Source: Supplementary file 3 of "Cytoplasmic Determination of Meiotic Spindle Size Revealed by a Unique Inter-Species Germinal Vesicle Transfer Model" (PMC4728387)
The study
The authors exchange the GV, the large nucleus of the prophase-arrested oocyte, between mouse and pig oocytes to ask whether nucleus or cytoplasm influences meiotic spindle size and the timing of maturation.

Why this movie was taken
It illustrates the micromanipulation used to prepare pig GVs and pig cytoplasts (enucleated oocytes). The pig oocyte was stripped of cumulus cells, exposed to cytochalasin B (15 µg/ml) and demecolcine (0.1 µg/ml), and centrifuged for 10 min at 4000 g so that the GV could be seen. The tools are a holding pipette (blunt, left) and a sharp glass needle (right), used on the zona pellucida, the coat around the oocyte. Single view, apparently transmitted light; no fluorescent marker is described for this step. Frame interval, playback speed and scale are not given. The file's own caption gives only its number; the identification comes from the methods text.

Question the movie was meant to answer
How is the pig oocyte handled with the needle and holding pipette, and what happens to the zona, the oocyte and its contents?

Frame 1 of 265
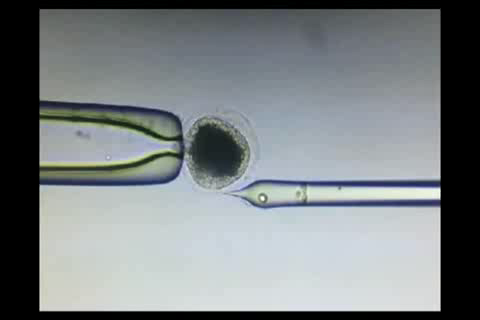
This is a pig oocyte arrested in meiotic prophase, a single large cell that keeps its chromosomes in a germinal vesicle (GV) until falling Cdk1 inhibition triggers GV breakdown and spindle assembly. The experiment separates GV from cytoplasm so that each can be tested for control of spindle size and maturation timing. The obstacle is lipid: pig oocytes are packed with droplets that scatter light and hide the GV, and centrifugation normally drives them to one side. Here the cytoplasm is a dense, opaque mass surrounded by a paler granular rim. The mass is probably packed lipid, perhaps seen along the axis of stratification, because no clear one-sided cap is evident and no GV can be identified.

Around the cell lies the zona pellucida, a glycoprotein coat that the oocyte does not fill: a clear perivitelline space separates the two, widest on the side away from the holding pipette. Cytochalasin B blocks actin assembly and should leave the cortex soft enough to deform without bursting, while demecolcine prevents microtubule assembly; neither effect is visible yet. The oocyte is held by suction and looks intact, with the needle tip beside the zona's lower edge and no opening discernible.

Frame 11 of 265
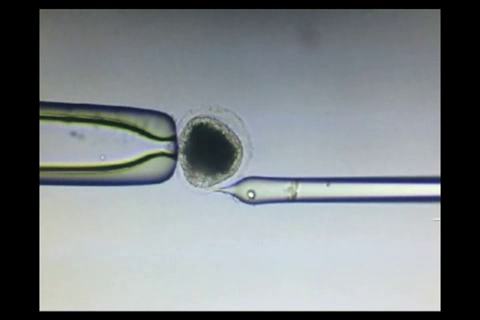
The oocyte is already responding to the needle while staying whole. As the tip first backs off a little and lifts against the zona, the cell and its coat rise by roughly half as much relative to the holding pipette; when the needle then lowers and advances along the underside of the zona, they sink back. By the end the tip lies slightly farther under the cell than at the start, and the oocyte surface facing it is flatter, giving a more angular outline. The holding pipette barely changes height, so these movements belong to the oocyte and not to the field.

The rise could be simple pushing from below. The flattening suggests that the needle is pressing the zona inward or starting to pass through it at a grazing angle, a path that would let it reach the perivitelline space without stabbing the cell. The frames do not show which. A cortex weakened by cytochalasin B would flatten easily, though an untreated oocyte would also deform under pressure. No cytoplasm leaks out, the lipid-dense mass keeps its place in the cell, and the GV remains hidden.

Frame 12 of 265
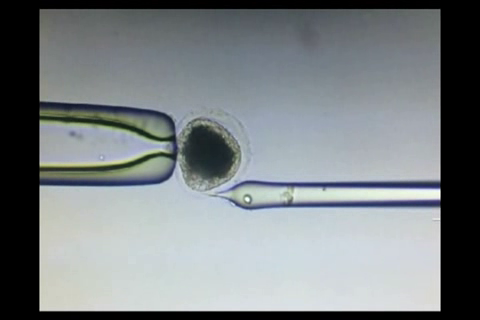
The zona now seems to be mechanically coupled to the needle, and it carries the oocyte with it. As the needle moves slightly downward and toward the holding pipette, the oocyte and its coat also shift downward, by less than the needle, while the pipette stays at the same height. The needle is moving away from the cell's centre, so simple pushing from below would not draw the cell this way. The tip has therefore probably caught in the zona or passed under it, which favours the grazing entry suggested earlier, although no puncture can be seen and the suction hold may simply be letting the oocyte settle.

The zona is an elastic glycoprotein meshwork, so it can spread a local pull around the cell. The oocyte keeps its angular outline and flattened face beside the needle, with no leak and no visible rearrangement of its dense lipid mass, so the load still appears to fall mainly on the coat.

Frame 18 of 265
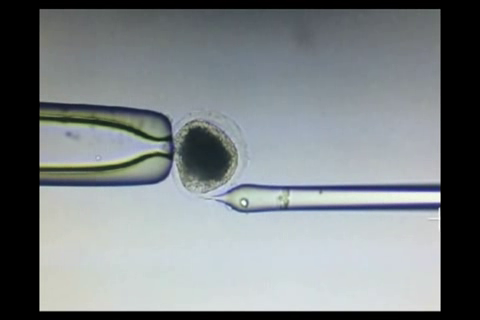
The zona is still transmitting the needle's pull to the whole oocyte. The needle takes one more small step away from the cell's centre and then stays put. The oocyte and its coat follow in the same direction by about half as much, while the holding pipette shows only the sideways movement shared by the whole field. This second matching response strengthens the idea that the tip is caught in the zona or lying just beneath it, although an opening still cannot be made out.

Once the needle stops, the oocyte stays in its displaced position. The coat has therefore probably not torn free, since a sudden release should let it recoil toward the pipette; weak suction that lets the zona slide without springing back is another possibility. The cell moves almost as one piece: its angular outline and central opaque mass keep their shape, and no cytoplasm escapes. The half of the movement it does not follow is probably taken up by local stretch or slip where the needle meets the zona.

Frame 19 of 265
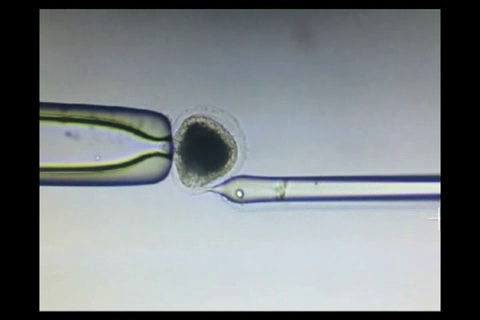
The oocyte and its zona now reverse direction with the needle, as expected if the coat is elastic and either carried by the tip or springing back as the earlier pull is relieved. The needle makes a quick step back toward the cell's centre and slightly toward the holding pipette. The oocyte rises by only about half as much, while the pipette stays still. Upward motion alone could be simple pushing from below, but the zona has followed the needle both away and back, and its faint outer line now passes beneath the tip. The tip therefore appears to lie inside the outline of the coat, probably entering the perivitelline space, although the entry hole is not resolved and a tip lying just above or below the zona would look similar.

The movement the oocyte does not follow appears as deformation: the face beside the needle is more obliquely flattened, and the cell's lower end is squeezed toward the pipette side. A cortex softened by cytochalasin B probably helps it yield, though there is no untreated cell for comparison. The lipid-dense mass moves along with the cell and no cytoplasm escapes, so the plasma membrane appears intact.

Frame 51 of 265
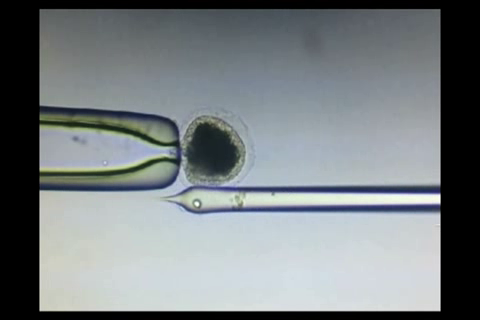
The needle is threaded through the zona, and the oocyte is squeezed hard beside it and then set free. As the tip slides toward the holding pipette between cell and coat, the zona bulges around and beneath it as a thin arc, following the tip as an enclosing coat would. The tip then jumps forward and emerges beyond the cell, so it has very probably pierced the coat a second time and left a bridge of zona outside the shaft. In another movie from this study, a mouse oocyte's zona is handled in a similar way.

Meanwhile the paler granular cytoplasm is forced into a blunt wedge between the two tools, and the lipid-dense mass is deformed with it. The wedge pulls back in one sudden step while the needle hardly moves, and the cell rises relative to the pipette; only later does the needle drop away and let the cell round further. Release without needle withdrawal suggests that the zona holding the cell against the shaft gave way, probably the moment the slit was completed, although slipping off is possible and no slit is resolved. Elastic recoil of the zona, with membrane and residual cortical tension, explains the quick recovery. The cell's lower face is still flat where the shaft lies against the zona. No cytoplasm leaks out, and the GV is still hidden.

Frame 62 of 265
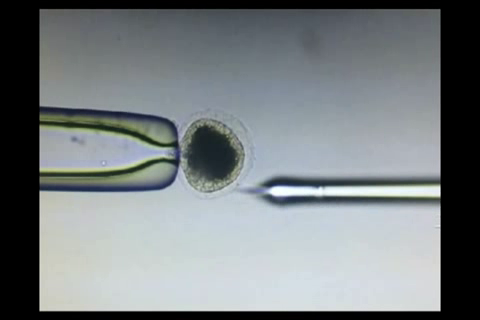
The oocyte finishes rounding once the needle stops touching it, so the flattening left in its lower face was a reversible response to load. As the needle pulls down and away, the cell settles slightly toward the space it left, its lower face becomes convex and a thin perivitelline gap shows there again. This happens quickly, and the shape then holds steady.

Elastic recoil of the zona, with membrane and residual cortical tension, probably drives the rounding. The oocyte is not dragged along as the needle withdraws, so the shaft is no longer threaded through the coat. That supports a completed cut along the lower zona, whose edges would have closed elastically, since no gap is visible there. No cytoplasm leaks out, and the lipid-dense mass still hides the GV.

The blurred needle now returns beside the zona's lower side away from the pipette; being out of focus, its apparent contact does not establish entry.

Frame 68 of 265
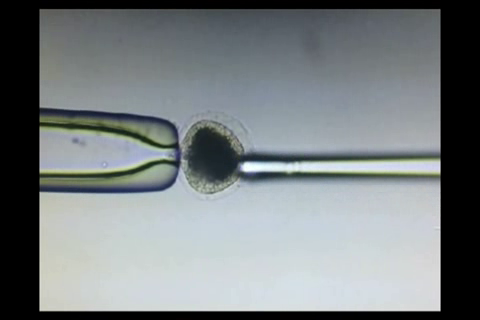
The oocyte does not respond mechanically as the needle moves in, so little of the needle's force is reaching the cell. In quick steps separated by pauses, the needle shifts toward the holding pipette and up toward the cell's midline, until its blurred shoulder overlaps the zona and cell margin. A shoulder that broad, at the level of the cell's equator, should dent or push the oocyte. Instead the cell keeps its rounded lower face and moves only with the slight drift it shares with the pipette. The needle is therefore probably passing above or below the oocyte.

The fine tip is hidden against the lipid-dense mass, so light contact or a small puncture cannot be excluded. The mass's apparent extension to the margin is probably the needle's shadow rather than lipid movement. No cytoplasm leaks out, and the GV remains hidden.

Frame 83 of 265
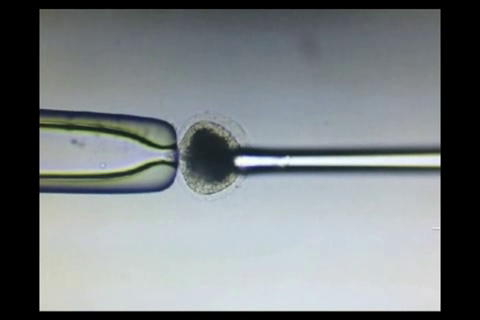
The oocyte still does not respond to the needle, which supports the view that the needle is passing above or below it instead of pressing on it. In small early steps the needle advances slightly toward the holding pipette and closer to the cell's midline, then barely moves. Its walls become somewhat crisper while the oocyte and pipette stay equally sharp, so the needle itself has probably changed height and come closer to the cell's focal plane, though it is still out of focus. At the same level, this overlap should indent the zona or drive the cell against the pipette. The rounded lower face instead persists, and the cell drifts only with the field.

The operator is probably bringing the needle down or up toward the oocyte, in line with its middle. The tip cannot be followed against the lipid-dense mass, so light contact remains possible, but the frames show no puncture and no escaping cytoplasm. The steady shape without load suggests that the earlier squeezing left no gross damage. The GV is still hidden.

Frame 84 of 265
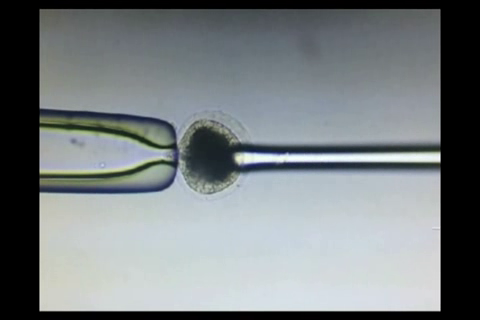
The oocyte and its zona now show a first, weak response to the needle on this approach, which suggests the needle has reached the coat. As the needle steps up toward the cell's midline and grows slightly crisper, the upper zona and cell margin rise by roughly half as much, and the cell edge also moves outward on both sides of the shaft. The lower margin and the pipette hardly move. Field drift would have carried the pipette too.

A cell edge that spreads outward without being pushed sideways points to the needle pressing on the oocyte along the viewing axis and beginning to flatten it, with the zona stretching around it. Simple lifting of the coat on the needle side would explain the upper margin alone. The change is small, only a few percent of the cell's width, so a slight roll of the oocyte on the pipette is also possible. The tip remains hidden, with no visible puncture, leak or lipid rearrangement.

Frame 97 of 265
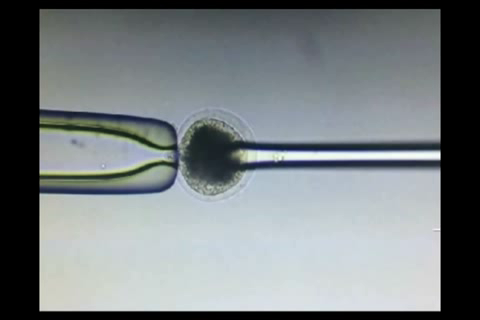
The oocyte is being flattened. Its outline spreads in small steps toward the needle side and becomes rounder, and the zona fills out with it. The holding pipette keeps the same sharpness and wall positions throughout, so the view has not been refocused; only the needle sharpens, as it would if it were moving closer to the cell's level. The broad needle is therefore probably pressing on the oocyte from above or below, and the cell widens as it loses height. Real swelling is a poor explanation for steps this abrupt that coincide with the needle's own.

The zona continues as a smooth arc around the needle's broad shoulder, and its edge can be traced faintly across the shaft, without the dent expected from a sideways push. That is what pressing along the viewing axis should look like. The zona and a cortex softened by cytochalasin B spread the load over the whole cell, and the cell stays intact. No puncture or leak is visible, and the lipid-dense mass still hides the GV.

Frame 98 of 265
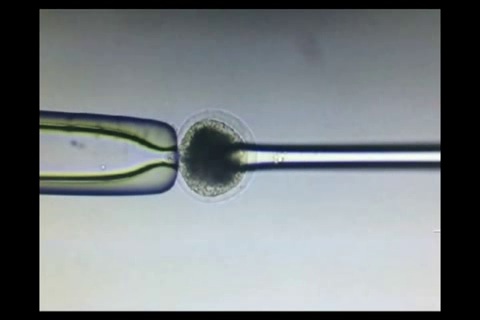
The oocyte does not visibly respond over this single step. The cell, its zona, the holding pipette and the needle all shift slightly downward together, so this is movement of the recording and not a pull on the coat. The needle gains no ground relative to the oocyte. The perivitelline space keeps its width, the zona still runs as a smooth arc past the needle's shoulder, and the granular rim and lipid-dense mass hold their shape.

The broadened outline of the last note is kept, so the oocyte is probably still held flattened under a steady load while the operator pauses. It neither springs back nor spreads visibly further in so short a time. No puncture or leak is visible, and the GV remains hidden.

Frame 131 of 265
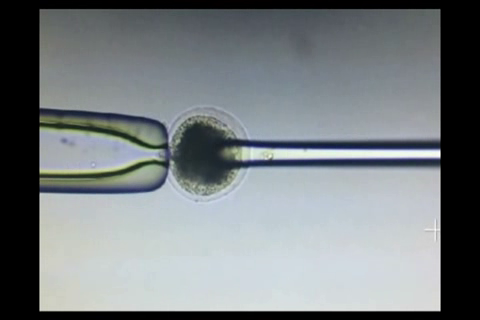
The oocyte keeps spreading slowly while the needle holds almost still over it. Its outline grows on both sides of the shaft until the needle-side face is nearly round, and the zona is drawn into a smoother, crisper arc. The holding pipette's image does not change, so this is the cell widening and not refocusing. The needle's walls sharpen a little, which fits a small further movement toward the cell's level. Continued spreading under a nearly fixed tool is what a viscous cell in an elastic coat would do, with cytochalasin B probably making the cortex yield more easily; slowly increasing load would look the same. The late sideways jump carries cell, pipette and needle together and is movement of the recording.

Late in the interval a dark speck becomes distinct on the outer face of the lower zona, where the needle had been threaded. It may be debris, or material at the cut. The paler patch at the oocyte's needle-side margin lies within the needle's outline and moves with it, so it is probably cytoplasm viewed through the glass and not the GV. No leak is visible, and the perivitelline space stays open.

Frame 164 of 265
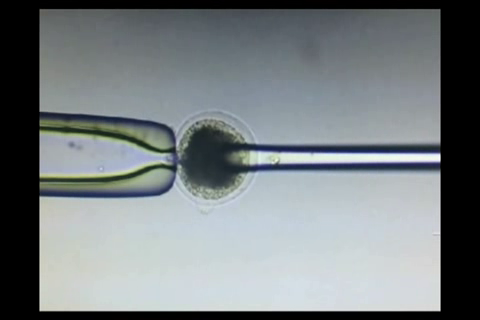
The oocyte is starting to push material out through an opening in its zona. A small, pale, rounded bud appears outside the coat early in the interval, carries the dark speck outward on its tip, and grows steadily. It lies on the lower side where the needle was threaded earlier, which is good evidence that the early manoeuvre cut a slit that had closed elastically and now opens under pressure.

The needle and pipette mostly share the field's drift, so no sideways push drives the bud. The cell has stopped widening, or nearly so, while the broad needle still lies over it. Pressing on the oocyte along the viewing axis probably keeps the pressure inside the zona high and forces out its most yielding contents near the slit.

The rounded outline suggests a membrane-covered bulge, made easier by cytochalasin B's softening of the cortex, but no connection to the cell is resolved and leaked material remains possible. The lipid-dense mass stays inside, and no GV is recognisable in the bud.

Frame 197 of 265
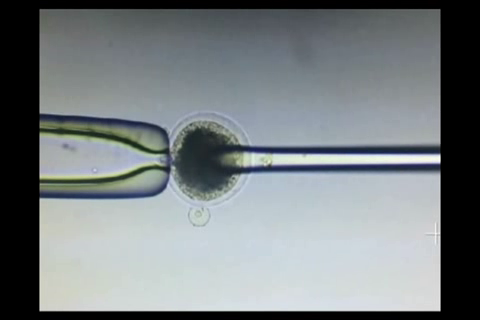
The oocyte is extruding what is almost certainly its GV through the slit in the zona. The small bud becomes a smooth, clear sphere, and a single round body appears inside it, as expected for the large, compact nucleolus of a pig GV. The sphere is a little over a quarter of the flattened cell's width, which also fits. The bud was therefore the leading part of the nucleus.

Its outer edge advances slowly at first, then fastest as the sphere rounds up outside the zona, and then slows almost to a stop, although the sphere still widens slightly. That suits a preformed body being forced through a narrow opening, slipping out once its widest part has passed, better than a continuing leak. Sustained pressure from the needle on the cytochalasin-softened cell probably drives it, though that force is inferred, as the tools mostly share the field's drift and the cell keeps its broadened outline.

The lipid-dense mass stays inside, and at the end only a few dark granules show at the sphere's zona-facing side. It still sits against the zona, probably enclosed in plasma membrane and joined by a stalk, but neither membrane nor stalk is clearly resolved.

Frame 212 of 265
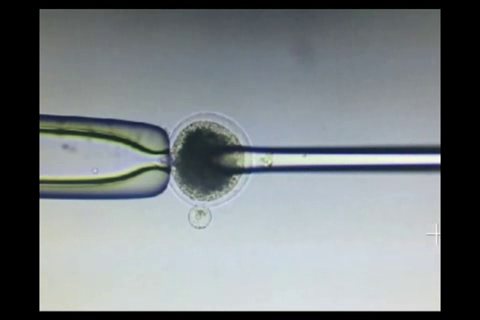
The oocyte is now feeding granular cytoplasm through the slit behind its GV, so the opening still connects the cell to the extruded sphere. More dark granules gather at the sphere's zona-facing side, then collect beside the nucleolus-like body and partly obscure it, while later specks lie in the zona just above. The granules advance gradually as the sphere enlarges slightly, by about a twentieth in diameter, and its outer edge moves a little farther out.

The granules stay within a smooth outer edge, which supports a plasma-membrane-covered bulge containing the GV and a little cytoplasm. They probably lie between the nuclear envelope and plasma membrane, over or behind the GV, although the envelope is not resolved and damage to it cannot be excluded. Residual pressure in the cytochalasin-softened cell probably drives the flow, since the needle makes no obvious new movement. Most of the lipid-dense mass stays inside, and the GV has not yet separated.

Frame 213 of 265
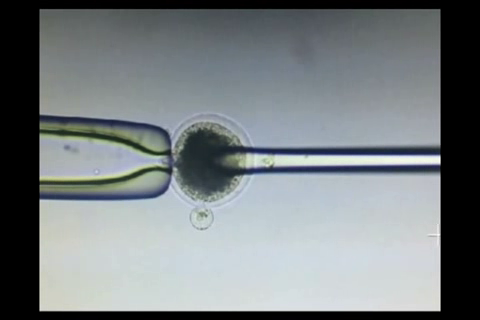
The oocyte and its extruded GV show no resolvable change over this single step. The cell, zona, sphere, holding pipette and needle all shift together by about the same small amount, and so does the cross on the display. The recording itself has therefore moved, and this is not a new push on the oocyte.

The sphere keeps its size and its place against the outside of the zona, with the granules still gathered toward its zona-facing side around the nucleolus-like body. Its smooth edge persists, so the GV and the little cytoplasm with it probably remain enclosed by membrane. The step is too brief to tell whether the slow flow of granules through the slit has ended. The sphere's unchanged position is consistent with a remaining stalk, but simple adhesion to the zona would look the same. The lipid-dense mass stays inside the oocyte.

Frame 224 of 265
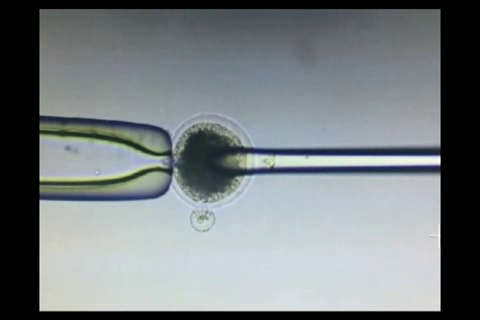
The oocyte is probably still feeding a little granular cytoplasm through the slit, and this cytoplasm is accumulating over the extruded GV. The granules remain mainly in the zona-facing half of the sphere, but they now spread across more of its width there and cover more of the nucleolus-like body, while the outer part stays clear. The sphere also seems marginally larger, though that gain is close to the limit of what can be measured. Its rim is no more beaded than before.

This pattern fits a small cap of cytoplasm pushed out behind the GV and held under the same covering membrane, so that the GV would leave as a karyoplast with a little cytoplasm on one side. Neither membrane is resolved. The oocyte, zona and tools share only a small drift, and the cell keeps its broadened outline, so sustained pressure, not a fresh needle stroke, probably drives the flow. The sphere remains against the zona, not yet separated, and the lipid-dense mass stays in the oocyte.

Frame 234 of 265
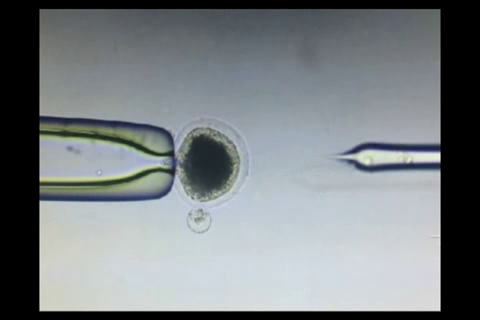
The oocyte relaxes as the needle lifts its load, and its GV stays outside. The cell first shortens across the shaft when the needle draws back to the near edge, then narrows along the axis from pipette to needle once the shoulder leaves it. By the end that width is down by roughly a fifth, and it shrinks slightly further after the tip has left. The zona contracts less, so a wide perivitelline space reopens on the needle side. The extruded sphere is far too small to account for that loss. The oocyte is therefore regaining height, and its return to nearly the outline it had before the needle came over it strongly supports the inference that the broad needle squeezed the GV out by flattening the cell. The holding pipette's image changes little, so refocusing contributes little.

The sphere neither shrinks nor slips back, and it moves toward the pipette with the relaxing zona, consistent with a remaining stalk or adhesion. Its granules stay mainly at the zona-facing side, leaving the outer part clear. The sphere's intact outline and the compact lipid-dense mass in the oocyte suggest that GV and cytoplast both survived the squeeze.

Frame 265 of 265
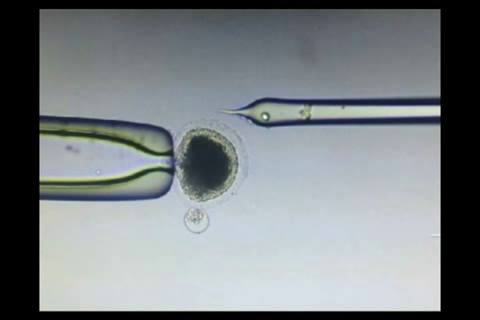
The oocyte and its extruded GV have settled into a stable state, with no pressure from the needle. The needle swings back to just outside the zona on the side opposite the GV and only hovers there. The cell keeps its narrower outline and open perivitelline space, so its recovery from the squeeze was essentially complete by the last note. The zona's more grainy look is probably a focus change.

The sphere neither swells, collapses nor slips back, and its granules stay on the zona-facing side. This supports an intact membrane around the GV and a little cytoplasm, probably with the slit closing elastically around any remaining stalk. The sphere does not drift off, but adhesion to the zona would also hold it.

The movie therefore ends with the GV outside the coat and the lipid-dense mass inside, but without a visible separation. The nucleus is identified by its shape and nucleolus-like body alone, and the slit itself is never resolved: it is inferred from the needle's passage through the zona and from the extrusion at the same side.

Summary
The prophase-arrested pig oocyte behaves as a soft cell inside an elastic zona, and pressure can push its nucleus out through a slit. By frame 19 the needle tip appears to lie inside the zona's outline; the coat bulges beneath it until the tip jumps out on the far side (frames 33–34). The squeezed cell springs free while the needle hardly moves (frames 44–45), probably because the zona was cut, and rounds up by frame 62 without visible leakage. From frame 84 the needle lies over the cell, whose outline spreads in steps and then slowly until about frames 131–164, as expected if it is being flattened. A small bud appears outside the zona at about frames 139–147; by frame 197 it is a clear sphere with one nucleolus-like body, almost certainly the GV. Granular cytoplasm follows from about frames 194–212. When the needle lifts (frames 225–234) the cell returns close to its earlier outline, and at frame 265 the sphere remains outside, against the zona, while the lipid-dense mass stays in the oocyte. Cytochalasin B probably made this deformation survivable, but no untreated cell is shown.

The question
The movie answers this in large part. The handling is clear: the pipette holds the oocyte by suction, the needle is threaded along the lower zona and comes free (frames 19–51), then lies over the cell and broadens it (frames 84–224) and withdraws (frames 225–265). The outcome is also clear: a small sphere leaves through the zona while most of the contents stay inside (frames 139–265). Less certain are the cut, never resolved but supported by the threading, the sudden release and the later extrusion at the same side; the squeeze along the viewing axis, supported by reversible broadening while the holding pipette's image stays the same; and the sphere's identity as the GV, which rests on its shape and nucleolus-like body. Complete separation, an intact membrane and the viability of either part are not shown.

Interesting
1. The clear, GV-like sphere emerges before most granular cytoplasm, and the lipid-dense mass stays behind (frames 139–212). The GV may have lain near the slit, through centrifugation or the operator's choice; in other work centrifugation gathers pig oocyte lipid at the cell's periphery [PMC12669909]. The order is fairly certain, the cause is not. DNA and lipid dyes, with slits at different angles to the GV, would test this.

2. The bud appears only after the cell has nearly finished broadening, and the sphere then keeps emerging while the outline stays almost constant (frames 131–224), moving fastest as it rounds up outside the zona (frames 176–184). Resistance at the slit and slow viscous flow under a steady load could explain this, but the load itself is not measured. My confidence is moderate. Constant-force compression at several cytochalasin doses and slit lengths would separate these.

3. The sphere keeps its size and does not slip back after unloading, with granules gathered toward the zona (frames 234–265). This suggests an intact covering membrane and perhaps a persisting stalk, with moderate confidence; adhesion to the zona is an alternative. Membrane and lamin labels, plus dye transfer from oocyte to sphere, would test both.

